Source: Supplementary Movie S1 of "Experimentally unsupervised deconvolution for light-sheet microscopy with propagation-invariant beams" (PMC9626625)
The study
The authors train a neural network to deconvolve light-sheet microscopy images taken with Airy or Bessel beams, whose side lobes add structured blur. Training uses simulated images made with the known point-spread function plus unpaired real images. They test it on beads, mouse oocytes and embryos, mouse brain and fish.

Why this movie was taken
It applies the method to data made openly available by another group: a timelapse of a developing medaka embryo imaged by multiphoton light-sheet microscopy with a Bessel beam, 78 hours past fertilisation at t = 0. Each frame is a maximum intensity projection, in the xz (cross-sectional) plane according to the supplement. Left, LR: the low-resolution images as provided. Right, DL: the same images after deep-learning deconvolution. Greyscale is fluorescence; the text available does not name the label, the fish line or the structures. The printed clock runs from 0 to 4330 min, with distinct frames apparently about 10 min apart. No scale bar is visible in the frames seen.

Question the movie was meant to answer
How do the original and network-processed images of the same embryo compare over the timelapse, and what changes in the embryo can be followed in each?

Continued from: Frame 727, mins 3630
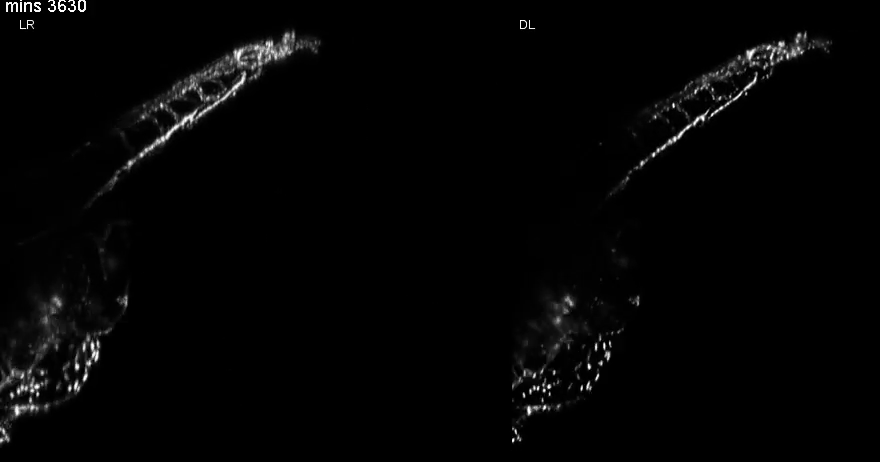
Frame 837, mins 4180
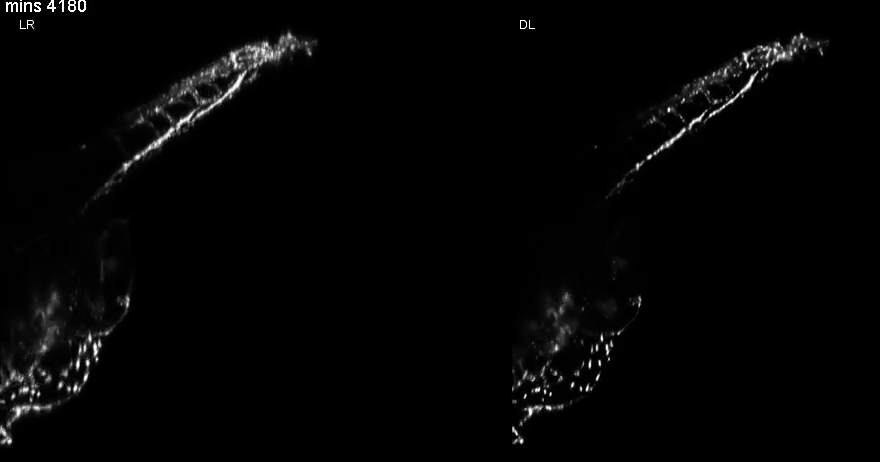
The embryo holds its straight-tailed posture in all the views here, about 90 minutes apart, and its labelled network has largely settled. The trunk's rungs keep their layout and the strand still spans the ladder to the terminal loop, but over a middle stretch it now looks more clearly doubled, as two parallel lines. Overlapping vessel segments or two neighbouring longitudinal vessels could produce this. By 4180 min the terminal loop is harder to make out and the strand's far end curves slightly, a late, small change more like a slight tail twist than remodelling.

The sac keeps its size and its rows of lengthwise-stretched cells, so the shrinkage has stopped. Stable rows suit endothelium on a fixed surface.

The eye's lower rim stays a fine, cell-bearing line from the sac to the rim cluster, clearer than at 3630, as expected of a vessel there, and a faint lens-like spot persists inside it. The streak beside the eye brightens by 3910, is strong at 4000, where a faint strand persists, and is weak at 4180, so it is probably a real structure whose brightness varies with angle or scatter. The patch of tissue next to the eye merely fluctuates.

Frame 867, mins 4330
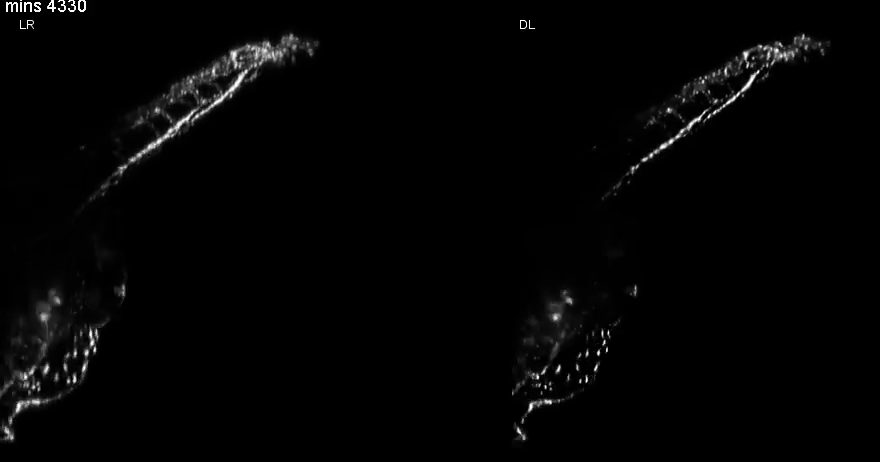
The head keeps making small, reversible tilts while the trunk network stays put. At 4200 min the front shifts slightly, and at 4230 a break crosses the tissue next to the eye as the rim cluster is displaced, so tissue probably jerked during the scan. By 4260 most of the earlier view returns, then a similar tilt begins by 4300 and goes further by 4330, when the eye's lower rim also fades. Muscle twitches are likely.

The streak beside the eye is strong at 4230-4260, dimmer by 4280 and weak at 4200, 4300 and 4330, which supports angle-dependent brightness. The patch next to the eye resolves into compact spots in the tilted views, with a fine strand below them at 4330, so posture governs part of its change; en face it is a hub of branching tissue between eye and sac, perhaps vessels of the head.

Sac cells outline a small open ring, clearest at 4300 and 4330, perhaps a vessel mesh seen more face-on. The trunk's rungs are unchanged. The strand still reaches the terminal loop and runs as two parallel lines through the ladder's middle, so the longitudinal vessel or vessels persist to the end of the film.

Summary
The labelled cells probably outline vessels of a medaka embryo. The film closely matches an open FLT4-EGFP (lymphatic endothelial reporter) time-lapse (PMC8137944), but the label is not named here and no flow is visible. In the trunk, loops seen by 550 min become a regular ladder by about 1470, and a beaded longitudinal strand extends tailward: it passes a tracked rung near 1350, closes over half its distance to the terminal loop between 1100 and 2240, and reaches that loop by 2990-3080. In front, winding vessels lie on the yolk dome. Until about 2240 the trunk slides toward its base while yolk vessels climb and an eye comes into view, so slow turning of the whole embryo explains much of the apparent folding of arch and hairpin. From 2270 to 2530 the embryo switches posture repeatedly; the frame at 2270 mixes two postures. It then stays mostly straight-tailed to 4330, apart from bends near 2660 and 2720 and small tilts, with the eye and a cell-studded sac exposed. The ladder survives every switch.

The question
The movie answers this partly. Both versions follow the same large events: ladder formation, strand extension, the posture switches and the exposure of eye and sac. The processed images separate crowded cells better along the trunk strands, the hairpin walls and the sac. They also halve the brightness of faint tissue while keeping 80-90% of the brightest points, so continuous structures can look broken, and the processed panel crops off the tail tip until about 2260. No independent sharp image shows whether every separated point is a real cell. A single projection misleads in both versions: the companion en-face view shows that the V-shaped join near 1990-2190 is two overlapping vessels. Deconvolution cannot distinguish growth from turning, nor remove breaks left by movement during a scan.

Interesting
First, the trunk strand extends tailward past stable rungs, against the trunk's own drift. This could be lymphatic cells migrating in a chain, as reported for the dorsal lymphatic in the probable source dataset. I am confident of the extension, less of its identity. Lymphatic and blood markers, dye angiography and blocking Vegfc signalling would test it.

Second, abrupt posture changes cluster at 2270-2530. Front and tail sometimes seem to move separately (2370, 2420, 2440), in no fixed order, but they are scanned at different moments. This could mark maturing motor activity. Fast brightfield imaging with and without anaesthetic, plus calcium imaging of motor neurons, would separate twitching from mounting drift.

Third, trunk, yolk vessels and eye shift together for over 30 hours, and the sac looks smaller between 3080 and 3630 before holding its size. Body growth around the yolk, turning in the mount and organ reshaping are all possible. Tracking fixed landmarks in the full volume, with heart and eye markers, would separate them.

